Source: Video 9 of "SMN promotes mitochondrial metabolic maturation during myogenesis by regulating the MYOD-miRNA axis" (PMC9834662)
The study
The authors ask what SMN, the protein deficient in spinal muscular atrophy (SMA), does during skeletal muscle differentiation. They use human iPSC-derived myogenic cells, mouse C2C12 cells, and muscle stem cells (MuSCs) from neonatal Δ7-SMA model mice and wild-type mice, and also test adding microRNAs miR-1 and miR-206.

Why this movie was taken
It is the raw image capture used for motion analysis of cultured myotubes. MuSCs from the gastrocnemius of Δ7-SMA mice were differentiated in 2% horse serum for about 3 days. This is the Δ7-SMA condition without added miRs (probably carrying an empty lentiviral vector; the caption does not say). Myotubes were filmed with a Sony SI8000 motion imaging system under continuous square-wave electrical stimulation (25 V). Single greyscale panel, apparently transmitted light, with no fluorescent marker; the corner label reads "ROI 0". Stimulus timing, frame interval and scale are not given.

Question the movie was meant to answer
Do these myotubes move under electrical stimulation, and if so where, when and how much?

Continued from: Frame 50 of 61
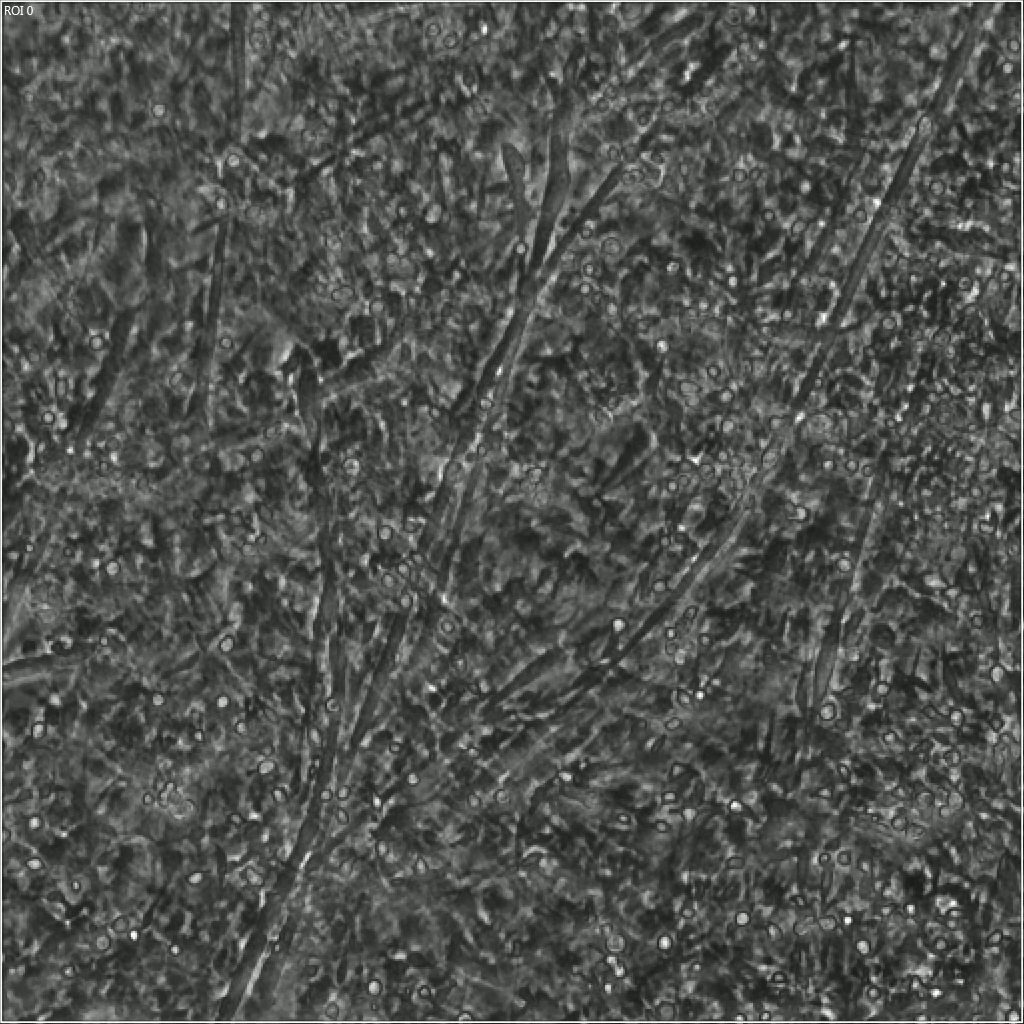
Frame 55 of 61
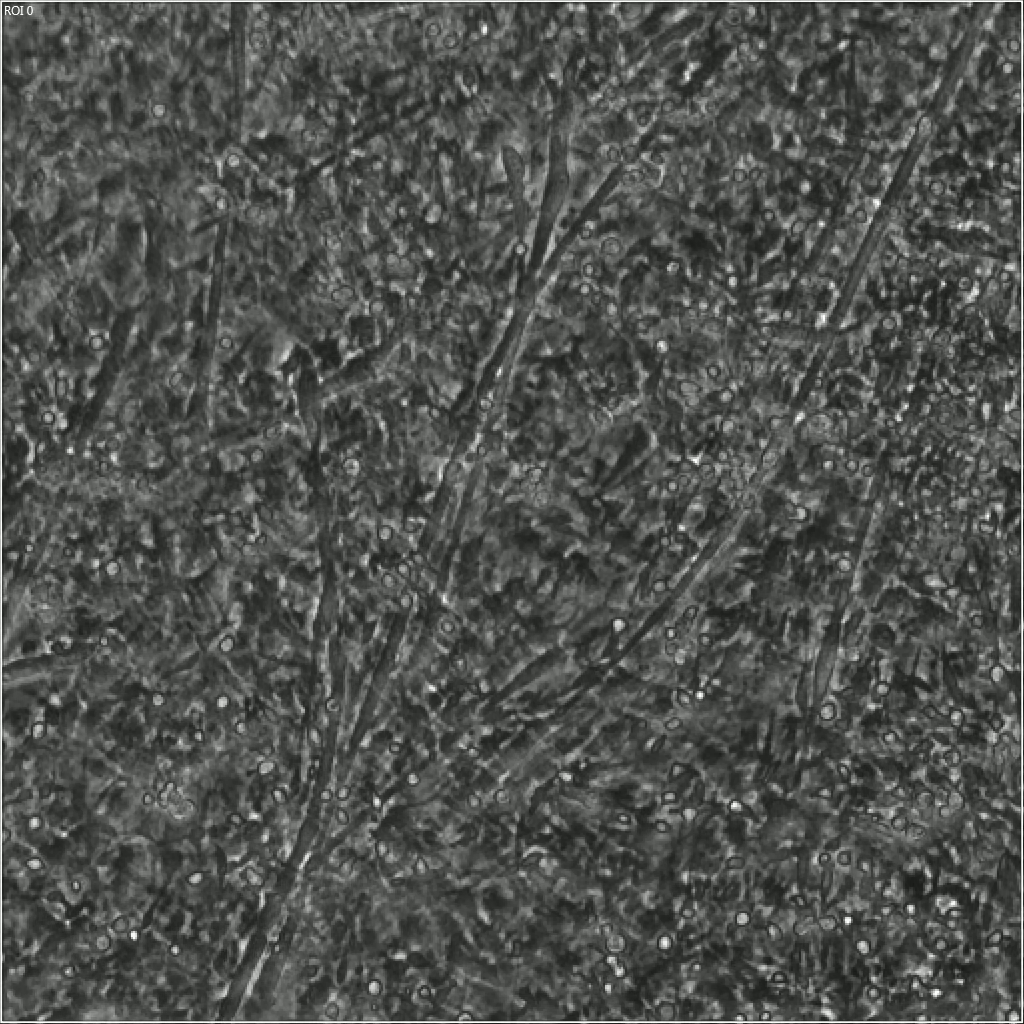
The Δ7-SMA myotubes rest for most of this interval and then contract a fourth time, with most of the rise in frame 55. The fork arms and leftmost tip are pulled toward the junction, the junction slides down the bundle, and the bend of the long tube shifts sideways. The thin process crossing the long tube is also tugged for a moment.

The onset falls about 17 frames after the third, so four contractions now keep nearly equal spacing. The same tubes have responded each time, which argues for a stable difference between responsive and quiet tubes and not for chance failures from pulse to pulse. The abrupt start again fits a field pulse setting off calcium release along whole tubes at once.

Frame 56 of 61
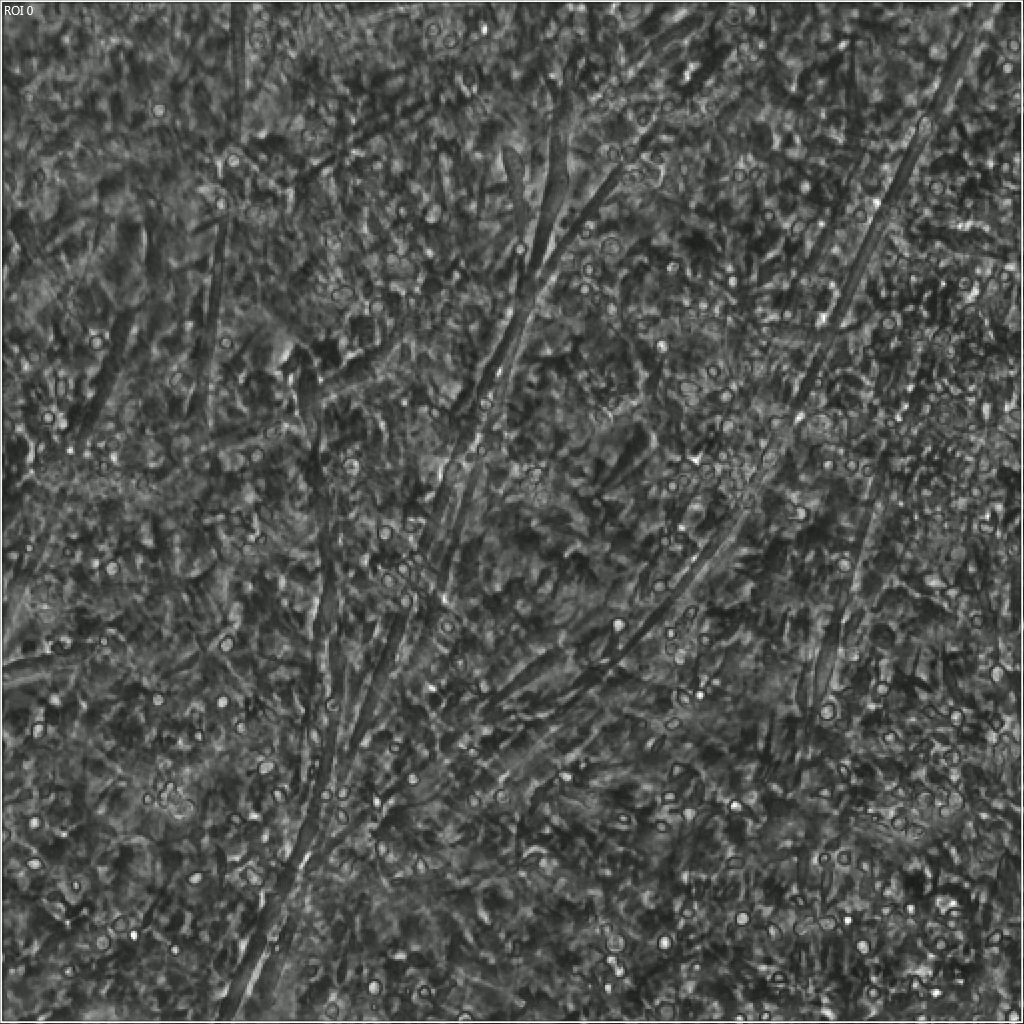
The Δ7-SMA myotubes stay shortened in their fourth contraction across this single frame step. The fork arms and the bend of the long tube are at nearly the same displaced positions as in the frame before, and the base of the bundle also holds. The thin process that was tugged has mostly sprung back.

The tubes are now in the brief held phase, when the pull of the cross-bridges and the resistance of the attachments balance. The movement is small enough to miss by eye in a textured field, which is why tracking image texture, as motion-analysis software does, suits this kind of culture.

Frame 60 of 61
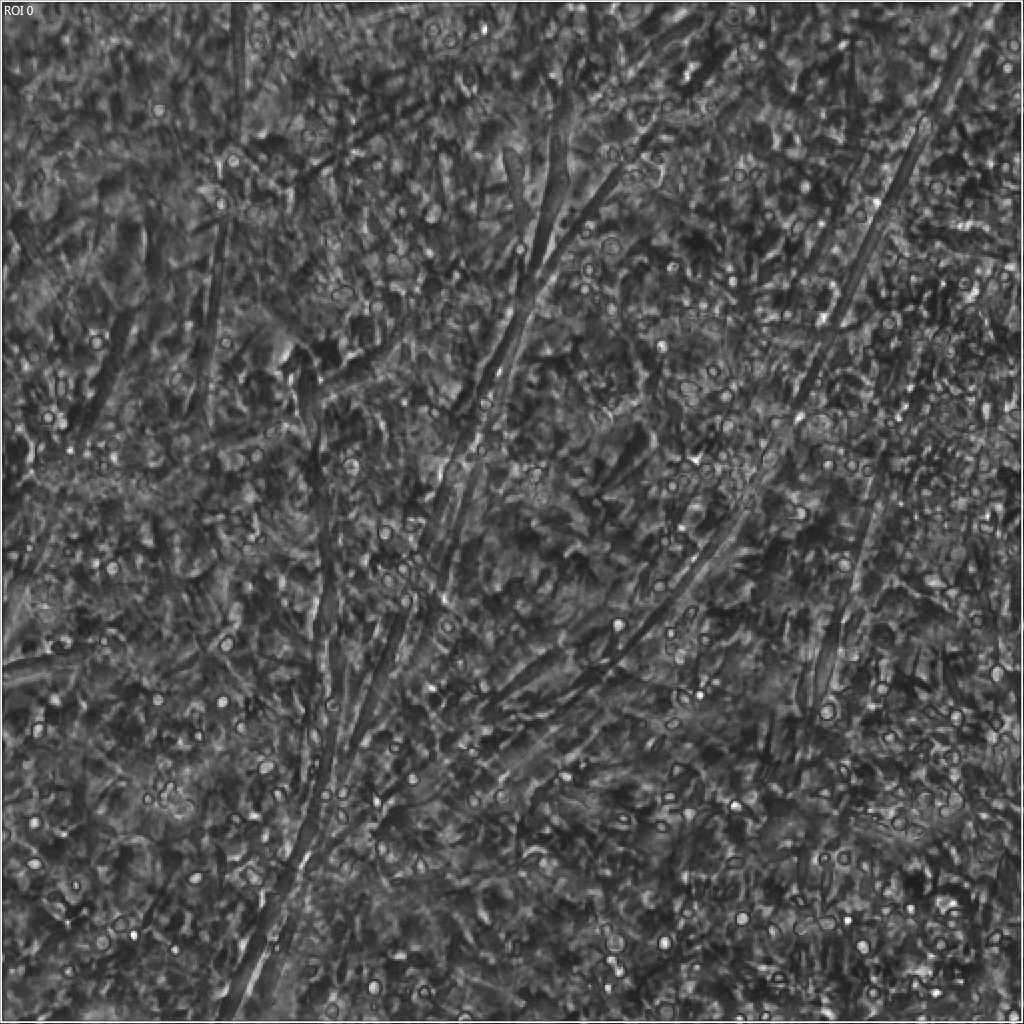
The Δ7-SMA myotubes pass the peak of their fourth contraction and start to relax as the recording nears its end. The fork arms are fully drawn in at frames 57 and 58. By frame 60 the middle arm, the base of the bundle and the bend of the long tube are on their way back, while the leftmost tip and the junction have yet to recoil.

The answer to the movie's question is therefore yes, but only slightly and in part of the culture. The fork and its bundle, and parts of the long tube, move together four times, while several other tubes do not visibly move. Responsive tubes evidently have working sarcomeres and probably intact excitation and calcium release. Whether the small travel reflects SMN loss needs wild-type and miR-treated tubes under the same pacing; calcium imaging could help separate weak sarcomeres from poor calcium release.

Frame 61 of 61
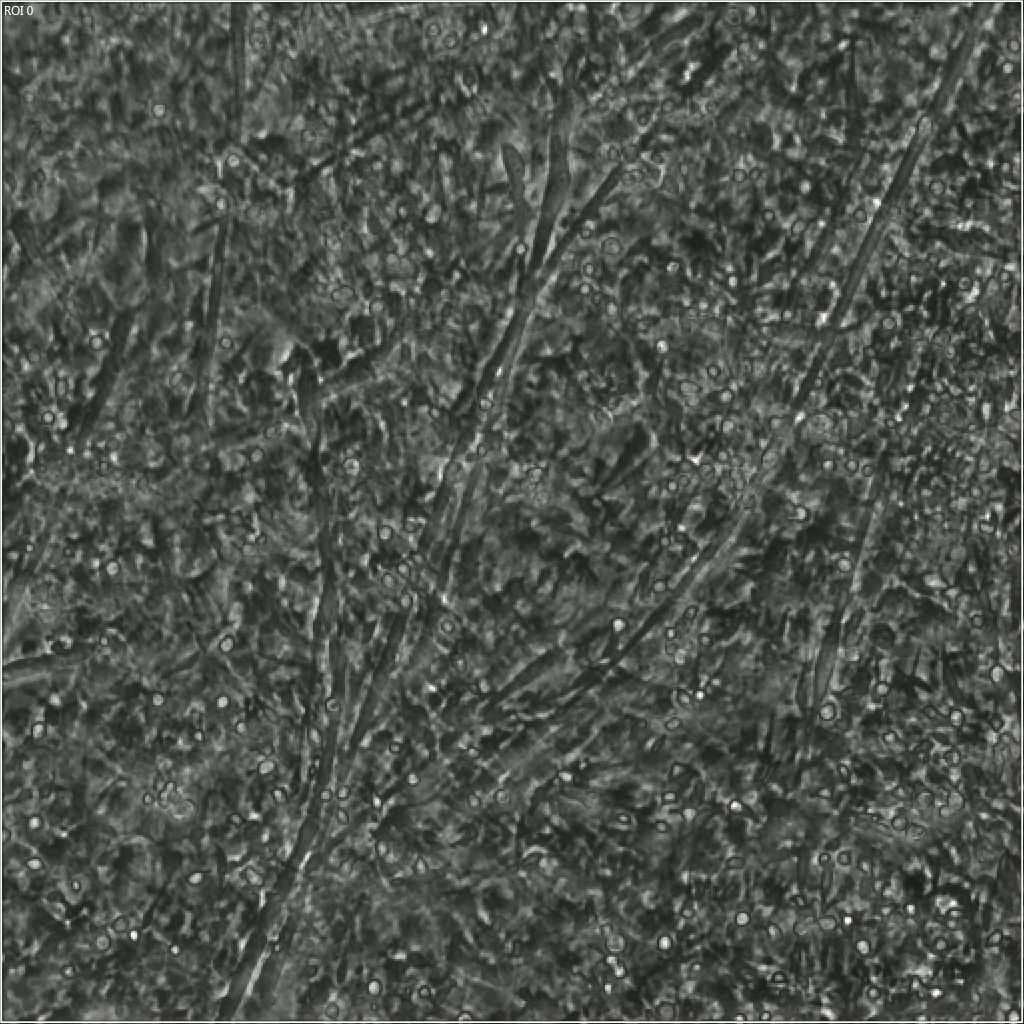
The Δ7-SMA myotubes end the recording partway through relaxing from their fourth contraction. In this last step the fork arms recoil by more than half of their remaining travel, the bend of the long tube comes nearly back, and the junction follows.

The leftmost arm's blunt, club-shaped tip sharpens because it moves outward again. A tip with little holding it draws back toward the junction when the arm shortens and springs out when the arm relaxes, and this one has done so with each contraction. It is therefore a local sign of contraction and not a change in image quality.

The tubes thus respond, repeatedly and by similar small amounts. The cause of the small travel, and any role of SMN loss, remains undetermined by this movie alone.

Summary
The muscle stem cells from Δ7-SMA mice had fused into long, thin, probably multinucleate myotubes over a layer that is probably unfused cells and matrix. Part of this culture contracts four times. The contractions start at about frames 5, 22, 38 and 55, that is every 16–17 frames (no clock is given). Each time the arms of the fork are pulled toward their junction, the junction slides down the bundle, and the bend of the separate long tube shifts toward a straighter course. The later three rise within one or two frames; the first looks more gradual. Relaxation takes longer, and the tubes return close to their starting length, so there is no visible contracture or detachment. Travel is well under a tenth of a tube's width, and similar in all four. The softening and sharpening of the leftmost arm's blunt tip is this same movement. The regular spacing and shared onsets fit field pulses that trigger calcium release and cross-bridge pulling, followed by calcium clearance. In C2C12 myotubes, pulsed contractions keep step with the pulses (PMC3534077). The pulses and calcium are not recorded here.

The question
The movie answers it largely. Do they move? Yes, slightly. Where? In the fork and its bundle, and in the bend and upper end of the long tube; several tubes away from the fork, and most of the layer, stay still. When? In four separate contractions; comparing frames 4, 9, 14, 23, 37 and 40 at the fork shows this best. How much? Only as a fraction of tube width, because no scale is given. Image compression may flatten or delay parts of each contraction. The movie cannot say whether the small travel reflects weak force, limited calcium release or firm attachment, nor whether SMN loss causes it. The companion motion map of a wild-type culture shows bursts over about half the field, against less than a fifth in the map of this one, but each is a single field and equal display scaling is not stated.

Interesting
1. The response is patchy: the same tubes move each time while others in the same field do not. Quiet tubes could be less mature, below threshold in the field, or too firmly attached. The difference is clear; its cause is a guess. Calcium imaging during pacing, a voltage series and α-actinin staining of the same tubes would test it.

2. Fork and long tube start together although the layer between them hardly moves. A shared pulse is the likely trigger; electrical coupling or a hidden mechanical link is possible. Confidence in the synchrony is good to within a frame or two. Switching the pulses off, or changing their rate, would test it, and a myosin inhibitor should abolish the movement.

3. Several tubes meet in a fork whose arms are pulled in together. They could be one branched myotube or separate tubes lying together. The shared movement fits both, since a common pulse would drive either. Dye injected into one arm, or membrane and nuclear staining, would help tell, though small dyes could also cross gap junctions.

